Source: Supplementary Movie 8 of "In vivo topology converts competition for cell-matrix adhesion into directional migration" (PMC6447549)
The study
The authors use cephalic neural crest cells of the frog Xenopus laevis to ask how migrating cells integrate two secreted signals they meet in the embryo, Sdf1 (Cxcl12) and the class 3 semaphorin Sema3A. Cells are cultured on the matrix protein Fibronectin, with or without these proteins.

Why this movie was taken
It is part of the description of cell shape and protrusions in culture. Cells express Life-Act-GFP (shown in grey), a live reporter of filamentous actin. Four labelled panels: top left, control (Fibronectin only); top right, Sdf1 added in solution; bottom left, Sema3A coated with the Fibronectin; bottom right, coated Sema3A plus Sdf1 in solution. The matching figure gives Sema3A as 15 ng/mL; the movie itself states no dose. Confocal microscope, 40X objective, one picture every 5 s for 8 min. The file opens with a text card, and the same sequence is repeated three times, so jumps back are loops. No scale bar or clock is visible in the frames supplied.

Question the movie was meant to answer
How do cell shape, spreading, and the form and activity of protrusions compare across the four conditions over these minutes?

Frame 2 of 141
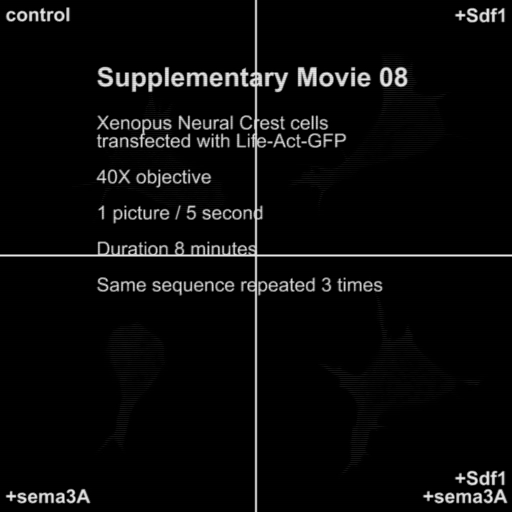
Cephalic neural crest cells are migratory cells that leave the neural tube border and crawl over Fibronectin, gripping it through integrins. In such cells, actin polymerisation, largely driven by Rac and Arp2/3, pushes out flat lamellipodia, while bundled actin forms thin filopodia; new adhesions hold these extensions, and myosin contraction retracts those that fail to hold. From other work in Xenopus, Sdf1 acts through its receptor Cxcr4 and raises Rac activity at the free edge of grouped crest cells, but it stabilises the protrusions of single cells only slightly (PMC2913244). Sema3A, through neuropilin and plexin receptors, lowers active Rac and collapses crest protrusions (PMC8714065), and in other cells it can weaken integrin adhesion. The experiment asks what a cell does when it receives both inputs, with Life-Act-GFP reporting where filamentous actin lies.

The cells have already taken up distinct shapes. The control cell is partly hidden by the text but is spread, with pointed extensions. The Sdf1 cell has a broad body and a long process ending in fine branches. The Sema3A cell covers the least area, with a compact, rounded body and one narrow tail, as expected if it spreads poorly. The cell given both signals is well spread and angular, with several processes, suggesting that Sdf1 offsets Sema3A, though this is one cell per condition. The title fade hides actin intensity, and protrusion activity cannot be judged yet.

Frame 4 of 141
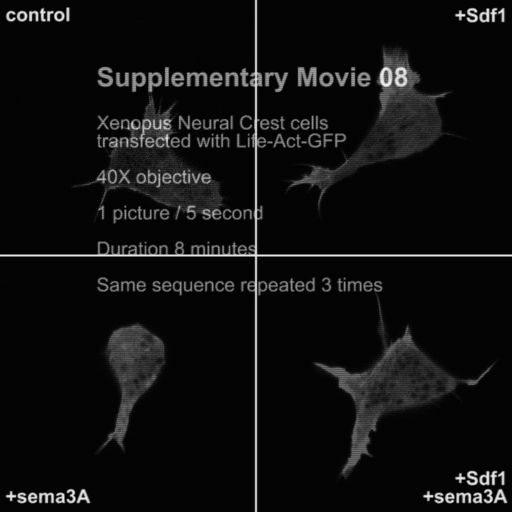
The cells keep the shapes already described, and the apparent rise in Life-Act-GFP comes from the title fade, so it is not evidence of actin assembly or of protrusions growing. What can now be read is where each cell keeps its filamentous actin. The control cell has a spiky, fan-like edge on one side and thin fibres at another corner. The Sdf1 cell carries a broad, ribbed front, probably a lamellipodium stiffened by actin bundles, opposite its branched process, plus fine lateral filopodia. The Sema3A cell has an almost smooth border, with spikes mainly at its forked tail, consistent with protrusion being restrained. The cell receiving both signals concentrates actin in its arms; the inward-curving edges between some of them suggest contractile tension between adhesion sites.

The dark round spots in the cell bodies are probably yolk platelets, common in early Xenopus cells, which exclude the reporter.

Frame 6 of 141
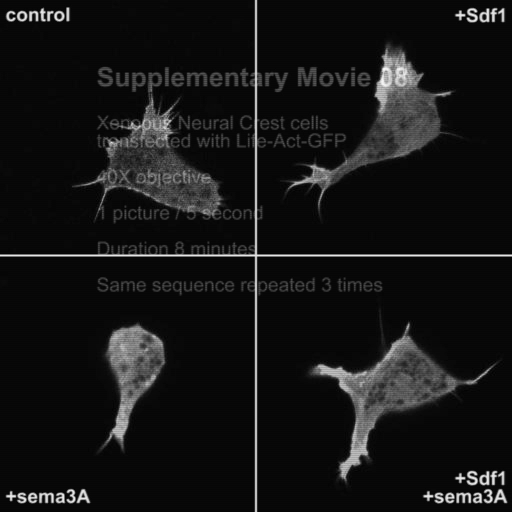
The cell receiving both signals is now visibly remodelling its protrusions. The tip of one arm changes from a tapered point to a blunt, actin-rich end, and a neighbouring arm reshapes its ragged tip. This probably reflects local actin assembly at the tips, balanced by retraction, while the cell body holds its place. Its long, thin process loses Life-Act-GFP signal even though the title fade brightens everything else, so this loss is real. Because a faint trace still spans most of its length, the process has probably thinned or lifted out of the confocal plane rather than fully retracted.

The Sdf1 cell reshapes the spiky margin of its broad front, and the fine branches at the opposite end shift slightly. Both ends therefore stay active without the body moving. The control cell keeps its fan and spikes with only small edge changes. The Sema3A cell barely changes, its smooth border and forked tail staying put, which fits restrained protrusion, though the interval is too short to compare rates.

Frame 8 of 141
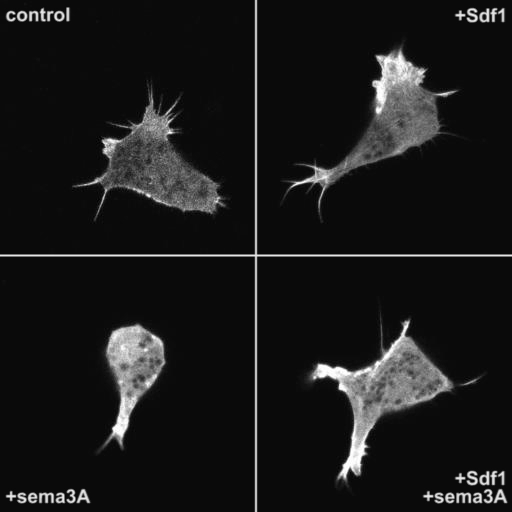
The cells given Sdf1, alone or with Sema3A, rebuild their protrusions within seconds while their bodies stay anchored. In the cell receiving both signals, the process at its sharp corner shortens and thins, and the corner itself draws back slightly, probably because adhesion there is yielding to cortical tension. Elsewhere the same cell builds: a short spike gains a broader, actin-rich tip, and the lower arm's end splits into fingers with small side spikes. Its faint long process persists, which argues against full retraction.

The Sdf1 cell's ribbed front becomes uneven and folded, with concentrated Life-Act-GFP along one flank. This suggests a lamellipodium ruffling where its edge fails to hold. At the opposite end the web between branches shrinks, leaving thin actin bundles, perhaps retraction fibres.

The control cell exchanges one protrusion for another: a small actin-rich lobe pushes out beside its fan as the fan's sheets draw back and leave fine spikes. The Sema3A cell again holds its outline, with actin strongest in its tail, so actin is present but drives little protrusion.

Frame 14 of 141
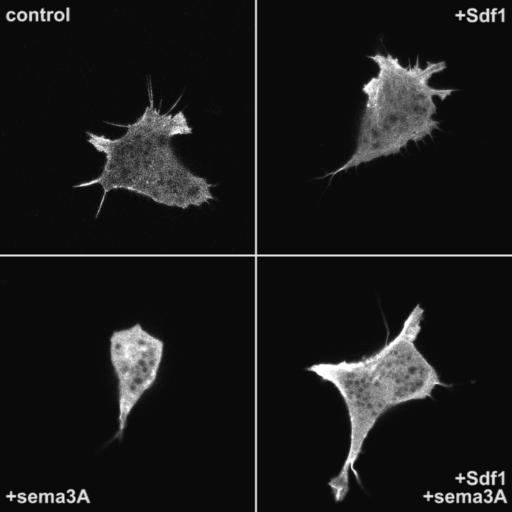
The Sdf1 cell is now withdrawing its rear. Its branched process loses its fingers one after another and shortens to a thin strand, probably because its adhesions release and myosin pulls the tail in. The front gains little ground, but its folded ruffle resolves into several small sheets and spikes, so the cell becomes more compact while still protruding.

The cell given both signals redistributes its protrusions. Its short spike steadily lengthens and widens into a sheet-like arm, while the lower arm narrows to a neck behind a paddle-shaped, probably still attached, tip. The blunting corner leaves a fading process behind. The faint long process has kinked as its base moves, confirming that it had not retracted.

The control cell also extends its side lobe and opens a new lamella beside its fan, so active protrusion does not require added Sdf1. The Sema3A cell is no longer static: its tail thins and loses actin and its body narrows, with no new sheet to compensate, suggesting retraction without replacement.

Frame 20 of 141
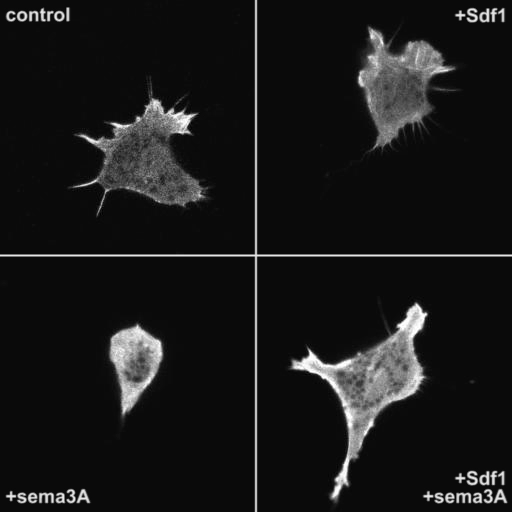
The Sdf1 cell now couples rear retraction to front protrusion and begins to shift its body forward. Its rear margin pulls in quickly, and the tail becomes a faint, wavy strand. The last fingers vanish first, then the strand's far end stays put at the point from which they used to branch, so that site probably keeps its grip on the Fibronectin after the finger tips have let go: the cell seems to be drawing out a retraction fibre. At the front, spikes are joined by a rounded, ribbed sheet, as expected if branched actin fills in between bundles, and a neighbouring arm lengthens.

The cell given both signals extends and forks one arm and broadens another's tip, while its opposite corner retreats and the paddle on its lower arm collapses to a narrow, knobbly strand. The control cell adds pointed sheets to its fan but barely moves.

The Sema3A cell nearly loses its tail and rounds up without new protrusions. Its platelets gather centrally, perhaps as it thickens, though a focus shift could contribute.

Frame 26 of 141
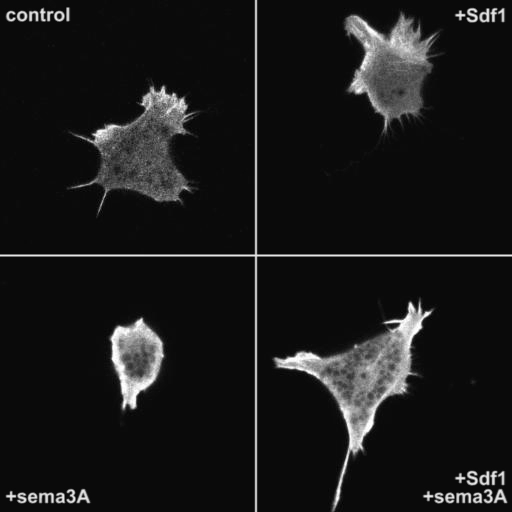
The Sdf1 cell now moves its whole body forward. Its rear advances, leaving short fibres on the Fibronectin, while the front gains ground: the rounded sheet spreads into a ribbed fan, then breaks into spikes, and the neighbouring arm lengthens and broadens. The old strand's far end has still not moved, supporting its reading as a retraction fibre.

The cell given both signals advances a long arm whose fork fills in, while the opposite corner withdraws. Another arm's blunt tip splits into actin-rich fingers, one bending sideways. Its lower strand becomes smooth and straight, probably pulled taut against a persistent attachment.

The control cell's fan and side lobe become rounder, as its far corner retracts with little net movement.

The Sema3A cell briefly bulges on one flank where Life-Act-GFP is weak, then regains an actin-rich rim. This could be a bleb-like swelling followed by cortical reassembly, but it builds no lasting sheet. Its tail ends as a short, two-pronged stub.

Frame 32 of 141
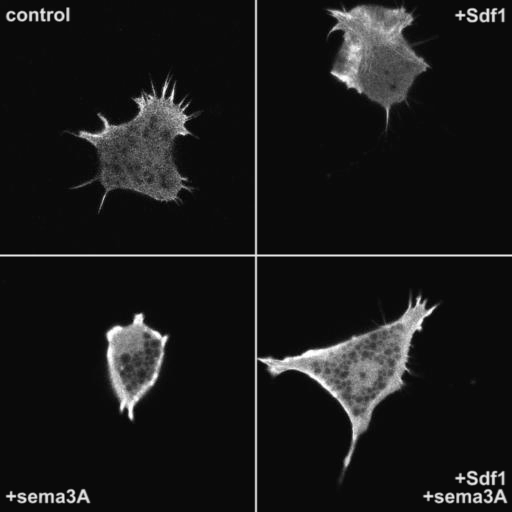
The Sema3A cell changes shape mainly by blebbing: a smooth bulge with little Life-Act-GFP swells from the flank opposite its earlier bulge and spreads along it, while the older actin border fades inside and a bright rim forms outside. This strengthens the bleb reading, with pressure pushing membrane off the cortex before a new cortex assembles. The cell's outline gains about a quarter in area as the platelets spread apart, so it partly re-expands, though a change of confocal plane could add to this. Small knobs also grow at its corners, but no broad lamellipodium forms.

The Sdf1 cell spreads its front instead. The gap between its two arms fills into one sheet, a flank lobe widens into an actin-rich ruffle, and the rear advances, leaving mainly one fibre.

The control cell's rounded sheets recede while some spikes lengthen past their former margin, so bundles probably keep growing there as the branched network is lost; its body stays put.

The cell given both signals extends one arm while its opposite strand, after staying taut, abruptly shortens and thickens. Its far attachment has probably released, relieving tension. The platelet-free centre with a dark spot is probably the nucleus and nucleolus.

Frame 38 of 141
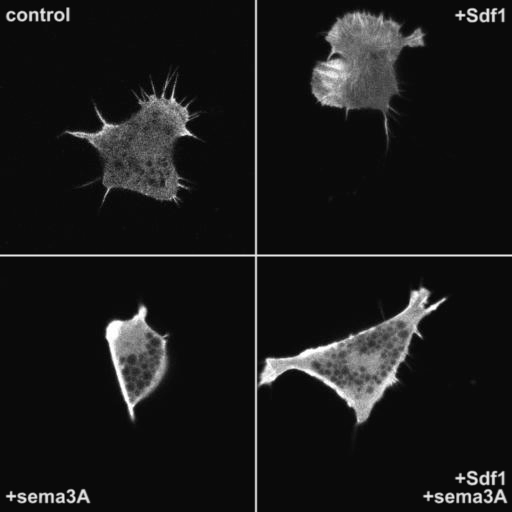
The Sdf1 cell keeps migrating while building a second broad front. Its flank ruffle opens into a rounded sheet, with ribs suggesting actin bundles within a branched network, and a small fan-tipped arm extends from the other side. The cell appears to drop back only because the field was reframed: relative to its stationary old strand, the rear still advances and one corner withdraws, leaving short fibres.

The cell given both signals finishes pulling in its lower strand, leaving a faint trace and a blunt corner. Meanwhile another arm's tip fans out and the leading fork separates into a paddle and a long spike.

In the Sema3A cell, the bulging flank flattens into a straight, actin-rich border, probably as new cortex contracts, while the opposite flank swells with weak Life-Act-GFP. A bright corner knob enlarges, but no thin sheet forms.

The control cell mainly lengthens and straightens corner spikes without moving its body.

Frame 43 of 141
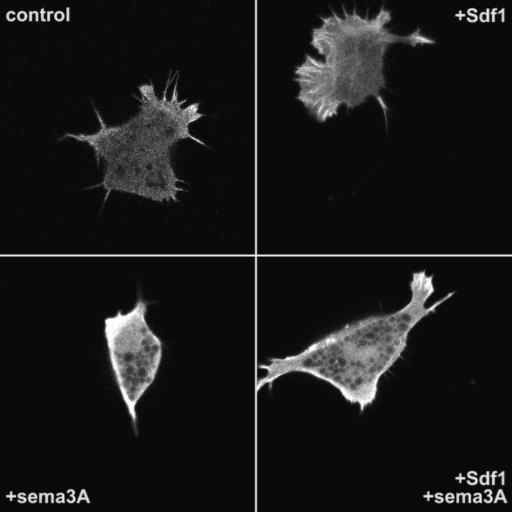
The cell given both signals is building protrusions at its arm tips while its cortex yields along one flank. One leading tip extends into a ribbed fan, its neighbouring spike lengthens slightly, and the opposite arm splits into fingers. The withdrawing corner blunts into an actin-rich lobe with one spike. The long edge between the arms, previously taut, bows outward, leaving the older actin line inside a dimmer margin. This resembles the Sema3A cell's blebs, so Sdf1 may not fully suppress that behaviour.

The Sdf1 cell turns. Its flank sheet becomes a larger, ribbed fan with a serrated edge while its older front recedes between spikes, and the body now shifts toward the flank fan instead of the older front. The side opposite the new fan draws in, and the side arm there lengthens as its fan tip collapses to a point. The lamella that is gaining ground probably sets the new direction.

The Sema3A cell pulls its swollen flank back into an angular, actin-rich border, consistent with cortical contraction. Its ends grow thin extensions, but no broad sheet.

The control cell expands two small actin-rich sheets among its fan's spikes, while its body stays put.

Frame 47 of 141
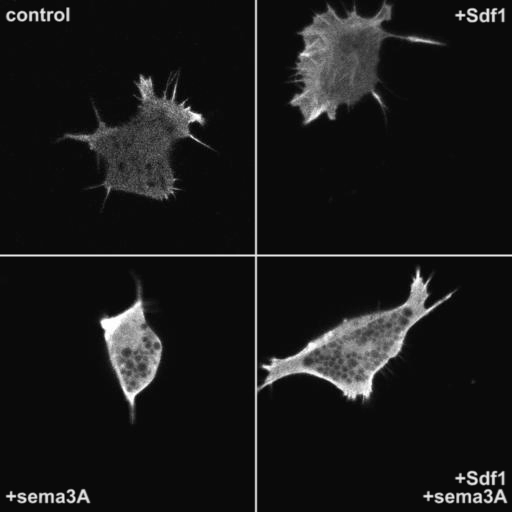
The Sdf1 cell merges its two fronts into one. The notch between the older front and the flank fan fills in, leaving a continuous serrated edge with pleats and short spikes, probably as branched actin bridges neighbouring protrusions while parts of the sheet fold back. Its side arm extends into a thin, actin-rich spike, and its rear fibre shortens.

The cell given both signals narrows its ribbed fan to a pointed tip with a side spike, so that lamella was short-lived, while the sheet between the opposite arm's fingers fills in. Its withdrawing corner becomes a toothed edge, perhaps bundles left as the lobe retracts. The bowed flank persists and its rim gains Life-Act-GFP, consistent with cortical reassembly.

The Sema3A cell pushes a small, actin-rich point from its bright corner, then largely withdraws it. Its upper process lengthens as its tail shortens, without a broad sheet.

The control cell extends one lobe into fingers, while another sheet collapses into a dense, probably ruffled, tip; its body stays put.

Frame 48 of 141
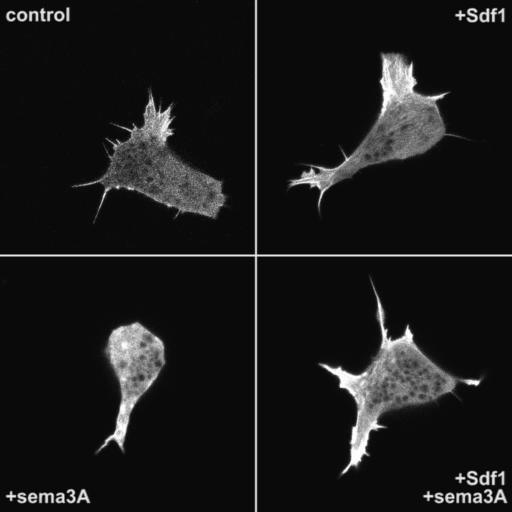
The cells did not make this abrupt change: the recording has looped to its start, so it shows no reversal of migration or spreading. With the title gone, the starting state can be set against the end of the 8 minutes. The Sdf1 cell converts a forked, tailed shape into a compact body behind one broad, ribbed sheet, with actin fibres crossing it and few platelets visible, probably because it has flattened. The cell given both signals trades four narrow arms for a longer body with forked ends, without such a sheet, yet its body has shifted roughly half as far as the Sdf1 cell's, so Sdf1 may restore protrusion and some movement more than broad spreading. The Sema3A cell withdraws its tail but gains only thin extensions and shifts least. The control cell loses its broad blunt corner and keeps its spikes and small sheets, its modest shift coming largely from that withdrawal.

The combined-signal cell's upper process starts bright, supporting its later real loss of Life-Act-GFP. Each condition remains one cell.

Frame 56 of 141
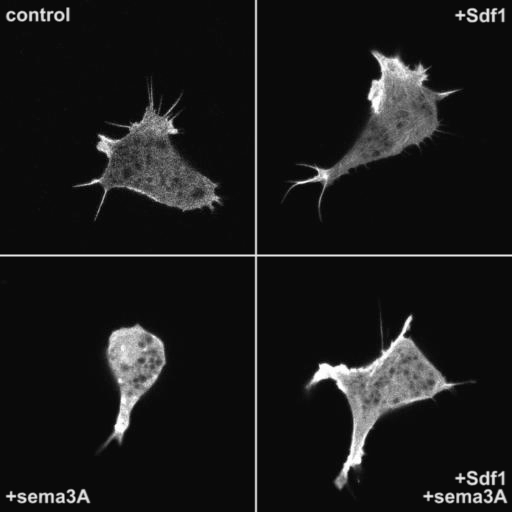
The cells are replaying the opening of the sequence, but without the title the order of their actin remodelling can now be read. The cell given both signals loses most of its upper process's Life-Act-GFP abruptly, leaving a thin, slightly shorter strand, so actin probably disassembled or flowed back faster than the extension withdrew. Its corner process first lengthens and bends, then thins and shortens as the corner draws back, suggesting a failed extension. Its short spike meanwhile grows steadily, and the side arm's tip becomes a thick, actin-rich hook.

The control cell's fan loses about 40% of its bright sheet area over these 80 s, leaving fine spikes, as a lobe emerges beside it and the far end tapers.

The Sdf1 cell breaks its ribbed front into points and a bright flank ruffle while its rear web recedes into thin branches. In the Sema3A cell, only the forked tail tip dims and retracts, with no new sheet.

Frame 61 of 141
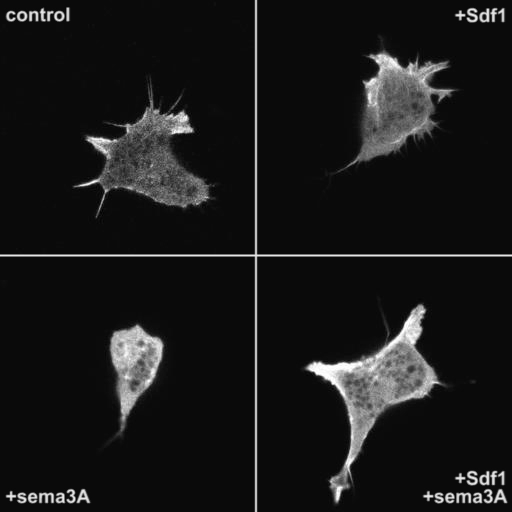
The Sdf1 cell lets go of its rear fingers before its tail pulls in. The curved fingers straighten as the actin-rich node joining them dissolves, but their tips also draw in, the longest by more than half its length within about 30 s, before they fade. Straightening shows that tension has risen, and the retreating tips suggest that their grip, or their actin core, then gave way. What stays behind is a thin strand ending near the old node. Meanwhile its front sends out a new arm and its flank ruffle dims.

The cell given both signals turns its short spike into a sheet: it first lengthens, then widens mainly from its base, probably as branched actin fills out around a bundled core. Its hooked arm collapses into a tapered, actin-rich point. The far remnant of its corner process stays put as the corner withdraws, suggesting persistent attachment.

The control cell opens a lamella beside its spikes as its far end rounds. The Sema3A cell's tail loses actin and narrows, leaving a faint anchored-looking fibre, with no compensating sheet.

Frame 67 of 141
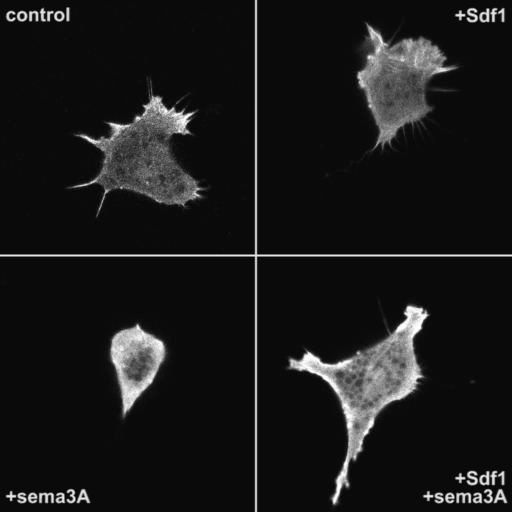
The Sdf1 cell builds its front faster than it pulls in its rear. Small folds appear between existing spikes, then expand steadily into a rounded, ribbed fan, so spikes come first and probably branched actin fills the gaps. A neighbouring spike loses its small web and persists as a bare filament, while the flank lobe swells briefly, then shrinks to a bright edge. At the rear, fine fibres lengthen as the margin recedes. The tail strand, straight at first, dims and turns wavy although its far end stays put; it has probably lost its actin core and tension before its adhesion.

In the cell given both signals, one arm forks early and keeps extending and another widens at its tip, while the lower arm's paddle collapses into a knobbly strand.

The control cell's sheet splits into spikes as a new pointed lamella grows nearby. The Sema3A cell loses its tail fibre without replacing it; its platelets blur and cluster centrally, so rounding or a focus shift remain possible.

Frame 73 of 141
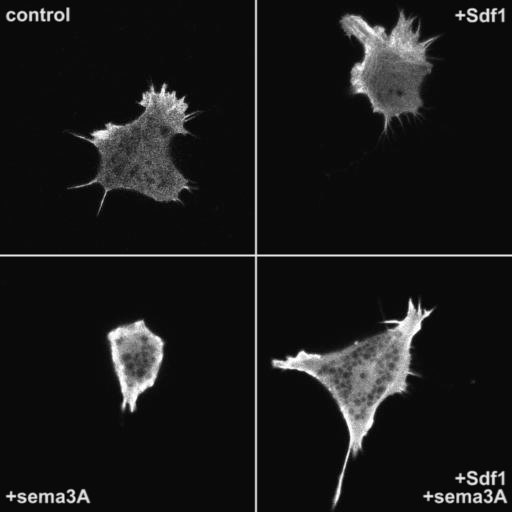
The Sema3A cell completes what looks like one bleb cycle. A smooth, actin-poor swelling rises on one flank, then Life-Act-GFP returns along its rim and the flank flattens into an angular border. At about 10 s per frame (estimated from the loop length), rim recovery takes only tens of seconds, probably as cortex and myosin reassemble under the membrane. The tail shortens to two prongs, with no sheet.

In the cell given both signals, the knobbly strand straightens early, then thins as the body above it narrows, so it is probably under tension. One arm's blunt tip splits; a thick finger swings sideways and thins into a spike while its neighbours lengthen. The opposite arm extends steadily as the spiky corner recedes.

The Sdf1 cell's fan breaks into spikes while the adjoining arm broadens; rear withdrawal comes mostly early, so its two ends are only loosely coordinated. The control cell widens its toothed fan while its side lobe swells, then condenses into a bright ruffle.

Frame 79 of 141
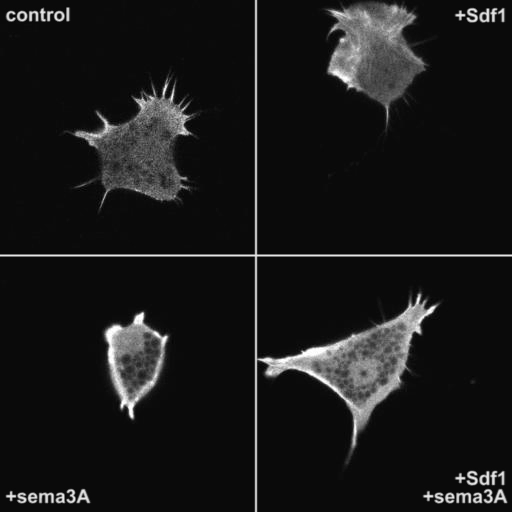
The cell given both signals loses its lower attachment late and suddenly. While the opposite arm extends and forks, its lower strand stays straight. The strand then shortens, thickens briefly at its end, and curves and dims as the corner above pulls up into a smooth, platelet-free lobe. This order suggests that tension rose until the far adhesion failed. A side finger beside the upper arm collapses earlier, leaving a faint fibre.

The Sema3A cell makes a second bleb, now on the flank opposite the first: the bulge swells within about 20 s, the old actin border inside it fades, and a rim brightens outside as it slowly draws back. Corner knobs grow later. Blebbing is therefore recurrent but not tied to one weak site, and no sheet follows.

The Sdf1 cell fills the gap between its arms as its flank lobe opens into a ruffled sheet and its rear fibres reduce to one; its front reaches the field edge, hiding further spread.

The control cell's fan recedes, but some spikes lengthen beyond its former margin, so bundles grow there rather than merely outlasting the sheet.

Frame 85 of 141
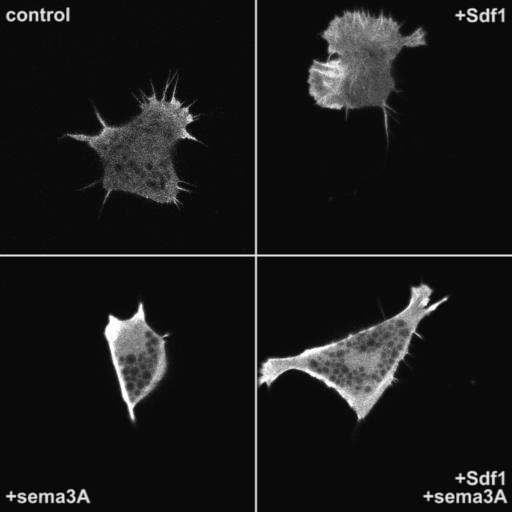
The Sdf1 cell builds a second lamella beside its main front and keeps it separate for now. Over roughly a minute its flank ruffle expands steadily into a rounded, toothed sheet crossed by Life-Act-GFP-rich ribs, probably bundles or folds in a branched network, while a notch still parts it from the front. A side arm extends a small fan as the nearby corner withdraws, leaving short fibres. The old strand is now a few faint, stationary dots, probably attached remnants.

In the Sema3A cell, the two flanks move together: the opposite flank begins to swell with weak signal while the formerly bulging flank is still drawing in, and the latter ends as a straight, bright border. Contraction on one side may therefore raise pressure that drives the next bleb, though the coincidence does not prove it. A corner spike lengthens, with no broad sheet.

The combined-signal cell's lower strand dims first, then its corner blunts and later sharpens; a lingering trace suggests only partial release. Both remaining arms then broaden at their tips.

The control cell mainly lengthens and thins its spikes, with its body in place.

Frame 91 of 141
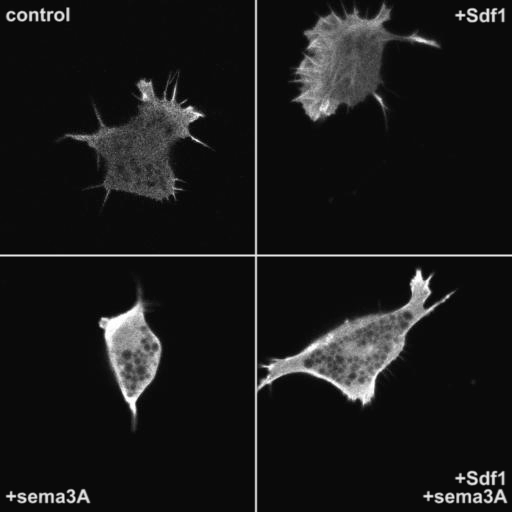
The cell given both signals appears to convert a corner's withdrawal into a bulge elsewhere. Its sharp corner blunts first; then the long edge between its arms bows outward, leaving the old actin line inside while a faint rim forms outside. Corner contraction may have raised the pressure that lifted the membrane, though cortical weakening could suffice. One arm's fan broadens, then breaks into bright points within about a minute, while the opposite arm splits into fingers.

The Sdf1 cell spreads its flank lamella until the notch beside the older front closes, even as that front recedes between its spikes. Its body swings from the older front's direction toward the flank lamella, so the newer sheet has probably become the leading edge. Its side fan narrows into an actin-rich spike as it lengthens, so probably bundling replaces the branched sheet.

The Sema3A cell flattens its swollen flank early, consistent with cortical contraction. Its upper spike grows past its former tip, and a rounded knob appears last at its bright corner, but no sheet forms.

The control cell grows a small paddle-like sheet among stable spikes.

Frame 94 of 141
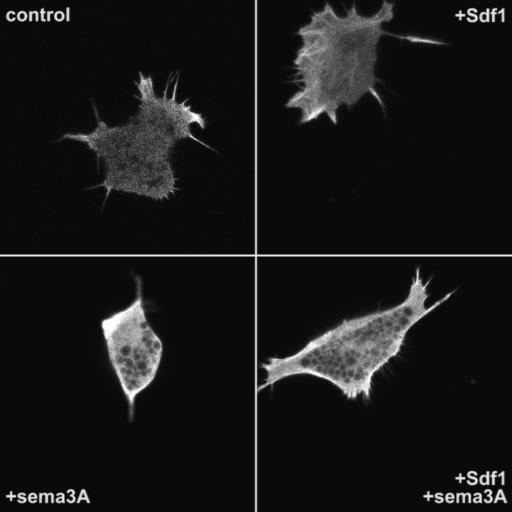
The Sdf1 cell reorganises its merged front rather than simply enlarging it. A compact bright fold at one corner stretches over about 30 s into a straight, actin-rich streak along a growing pointed extension, and a second point grows beside it, while other stretches of the edge sink into scallops between points. Actin bundles probably hold the points where the branched network between them retreats. Its rear margin and fibre draw in as the side spike thins and straightens.

In the cell given both signals, the withdrawing corner recedes first between small teeth, which sharpen as platelets move toward it. This fits bundles or attachment points resisting cortical retraction. One arm's fan steadily narrows to a long spike, while the bowed flank persists, so its bulge is not quickly retracted.

The Sema3A cell turns its corner knob into a brief point, then withdraws it within about 20 s: it can start a protrusion there but does not keep it. Its tail also shortens slightly.

The control cell's small paddle lengthens and splits into fingers as a nearby sheet condenses and bends.

